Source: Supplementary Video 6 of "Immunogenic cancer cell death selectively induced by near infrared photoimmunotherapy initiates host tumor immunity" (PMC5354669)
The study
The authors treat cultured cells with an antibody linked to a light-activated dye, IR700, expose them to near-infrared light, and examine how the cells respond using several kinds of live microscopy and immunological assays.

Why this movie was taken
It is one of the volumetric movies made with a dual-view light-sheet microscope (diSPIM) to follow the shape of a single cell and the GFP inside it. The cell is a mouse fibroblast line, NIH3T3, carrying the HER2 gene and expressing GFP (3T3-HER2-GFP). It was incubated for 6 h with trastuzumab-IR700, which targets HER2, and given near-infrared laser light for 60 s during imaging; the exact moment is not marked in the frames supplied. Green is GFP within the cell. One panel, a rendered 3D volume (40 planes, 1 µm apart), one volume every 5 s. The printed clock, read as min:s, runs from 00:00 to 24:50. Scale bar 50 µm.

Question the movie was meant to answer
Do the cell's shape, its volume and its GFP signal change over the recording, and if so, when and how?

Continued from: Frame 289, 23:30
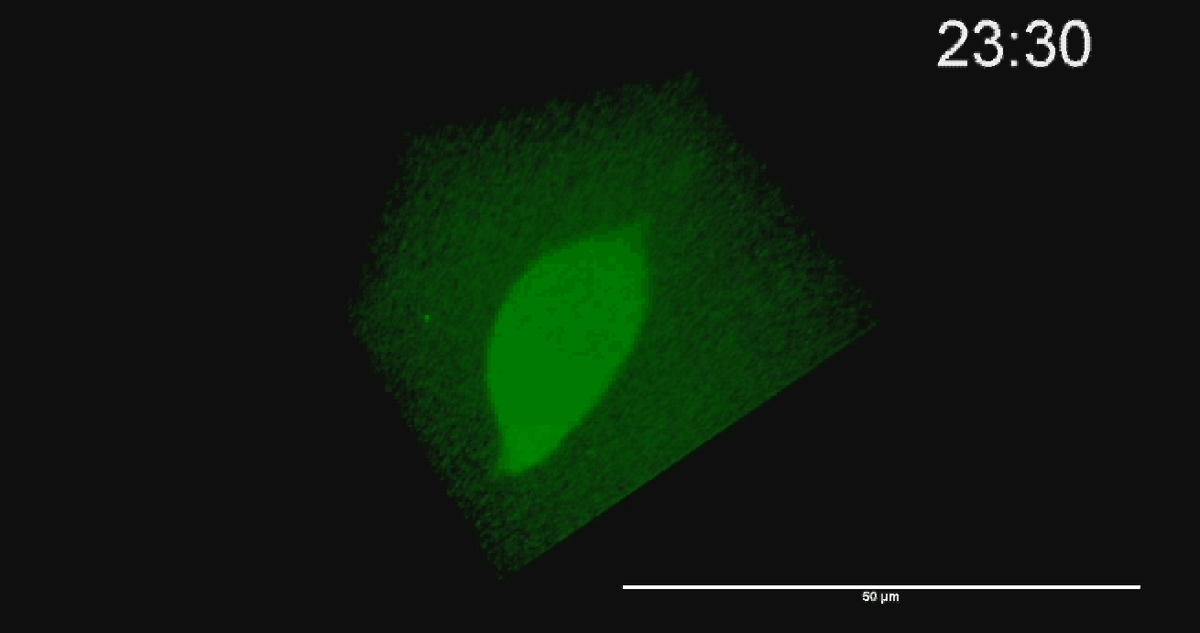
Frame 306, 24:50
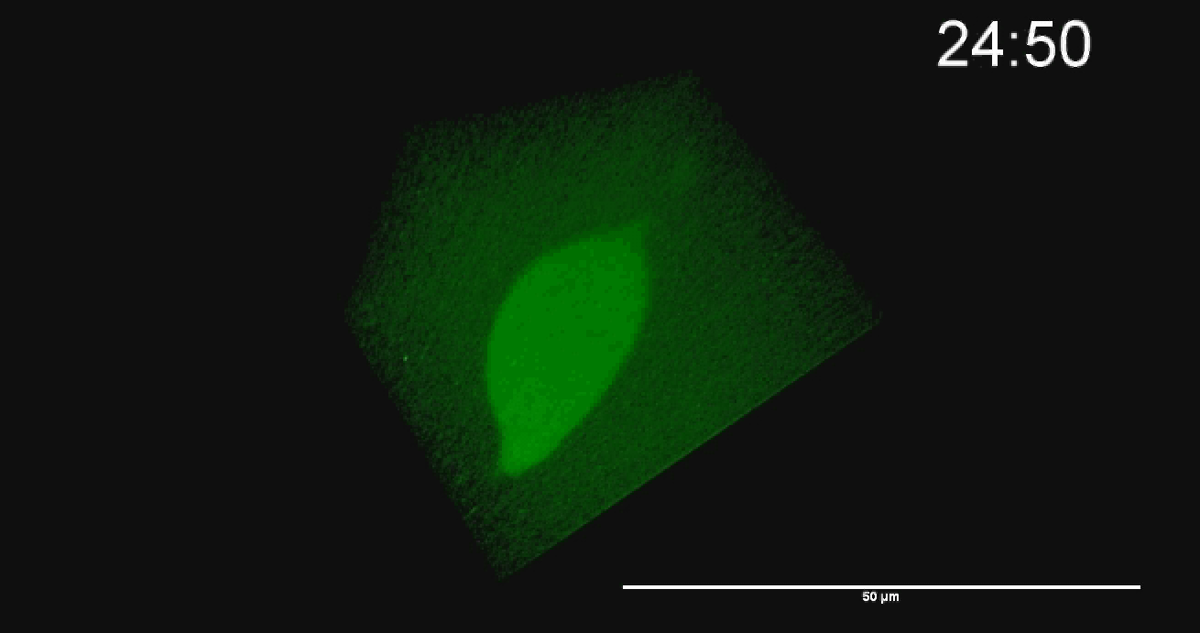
The fibroblast ends the recording much fuller than it began, with its protein barrier still working, almost twenty-four minutes after the presumed end of the light dose. From 23:30 to 24:50 the body stays close to 10.9 µm across, both flanks hold their positions to within measurement error, and the edge stays sharp and unblebbed. No halo spreads into the medium and GFP falls no further, so no protein-sized breach is evident. A very faint patch remains where the far tip was, which weakly supports a surviving adhesion.

Over the whole movie the body widens from about 6.9 to 10.9 µm at nearly constant length. The widening begins within a few minutes of the light, is fastest from about 05:50 to 07:50, then slows, while GFP in the body falls by about a third. A small ion leak, with water following until pumps, tension or spent gradients nearly balanced it, explains both changes best. Rounding at constant volume is unlikely, because it would require the body to flatten as it widened. This cell neither burst nor visibly leaked GFP; later failure remains possible.

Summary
This fibroblast's volume depends on membrane, ion pumps and actin cortex working together, while GFP shows whether its membrane holds protein. At 00:00 it is an intact spindle. Signal then floods the volume for about a minute and is gone by 01:10, most likely the near-infrared exposure. Afterwards the cell widens for about twenty minutes without blebbing or losing its sharp edge, and its GFP dims.

The body is about 6.9 µm across at 00:00, 7.1 µm at 01:10, 8.0 µm at 05:45, 9.7 µm at 11:45, 10.4 µm at 18:15 and 10.9 µm at 24:50. Widening begins within a few minutes of the light, is fastest from about 05:50 to 07:50, and slows after that, with nothing measurable after about 21:30. The body's length falls by only about 5% while the thin process fades.

The likeliest explanation is slow swelling: membrane lesions too small for GFP let ions in, water follows, and pumps, tension or spent gradients increasingly oppose it. The lesions themselves are inferred.

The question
Shape clearly changes after the presumed light: the slim spindle at 00:00 is visibly fuller at 05:45, 11:45 and 24:50. Volume probably rises, because the outline grows by about 55–65% at nearly constant length. If its unseen thickness were unchanged, volume would rise about 1.6-fold; if thickness grew equally, about 2.5-fold. One rendered view cannot measure this, and a rotation or flattening could contribute.

GFP in the body falls by about a third while the signal from the medium stays steady, and no halo appears. Brightness multiplied by outline area does not fall, so the protein was probably retained and diluted, with no bulk leak. If the rendering sums depth, this shows retention but not dilution.

The study's other movies help. An untreated, unlit cell (Video 7) neither swelled nor dimmed over a similar time, which makes spontaneous swelling and bleaching less likely if imaging was comparable. Another treated, lit cell (Video 5) swelled, blebbed and lost GFP signal within about seven minutes after the light. Light alone was not tested with this microscope among the movies opened, but an untreated cell under light in another microscope (Video 4) kept its gross shape for about 2.5 minutes. Flooded frames hide the immediate response.

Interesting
The body widens unevenly: one flank moves about 2.9 µm and the other about 1.2 µm, between nearly fixed ends. Adhesions or a stiffer cortex may restrain one side. I am confident of the asymmetry but unsure of its cause, since a slight rotation could mimic it. Imaging labelled actin and paxillin in the full volumes would test this.

The stretch of thin process between body and tip fades almost to background by about 10:00, while a faint tip patch stays in place, at least until late. It may be draining into a fine tether. The process holds too little cytoplasm to account for the body's widening. Confidence in drainage is low because dilution or bleaching also fits; a membrane dye would show whether a tether survives.

The widening slows without rupture or blebbing. In other work, 3T3/Her cells given 48 s of near-infrared light burst on average about 155 s afterwards, having swollen by up to 30% [PMC5732807], so this cell tolerated a larger apparent enlargement, reached more slowly. Repair, pumps or cortical tension may be catching up, or ion gradients may have run down; confidence is high for the slowing and low for the mechanism. Sodium and calcium indicators, small impermeant dyes, ouabain or altered osmolarity could separate these.

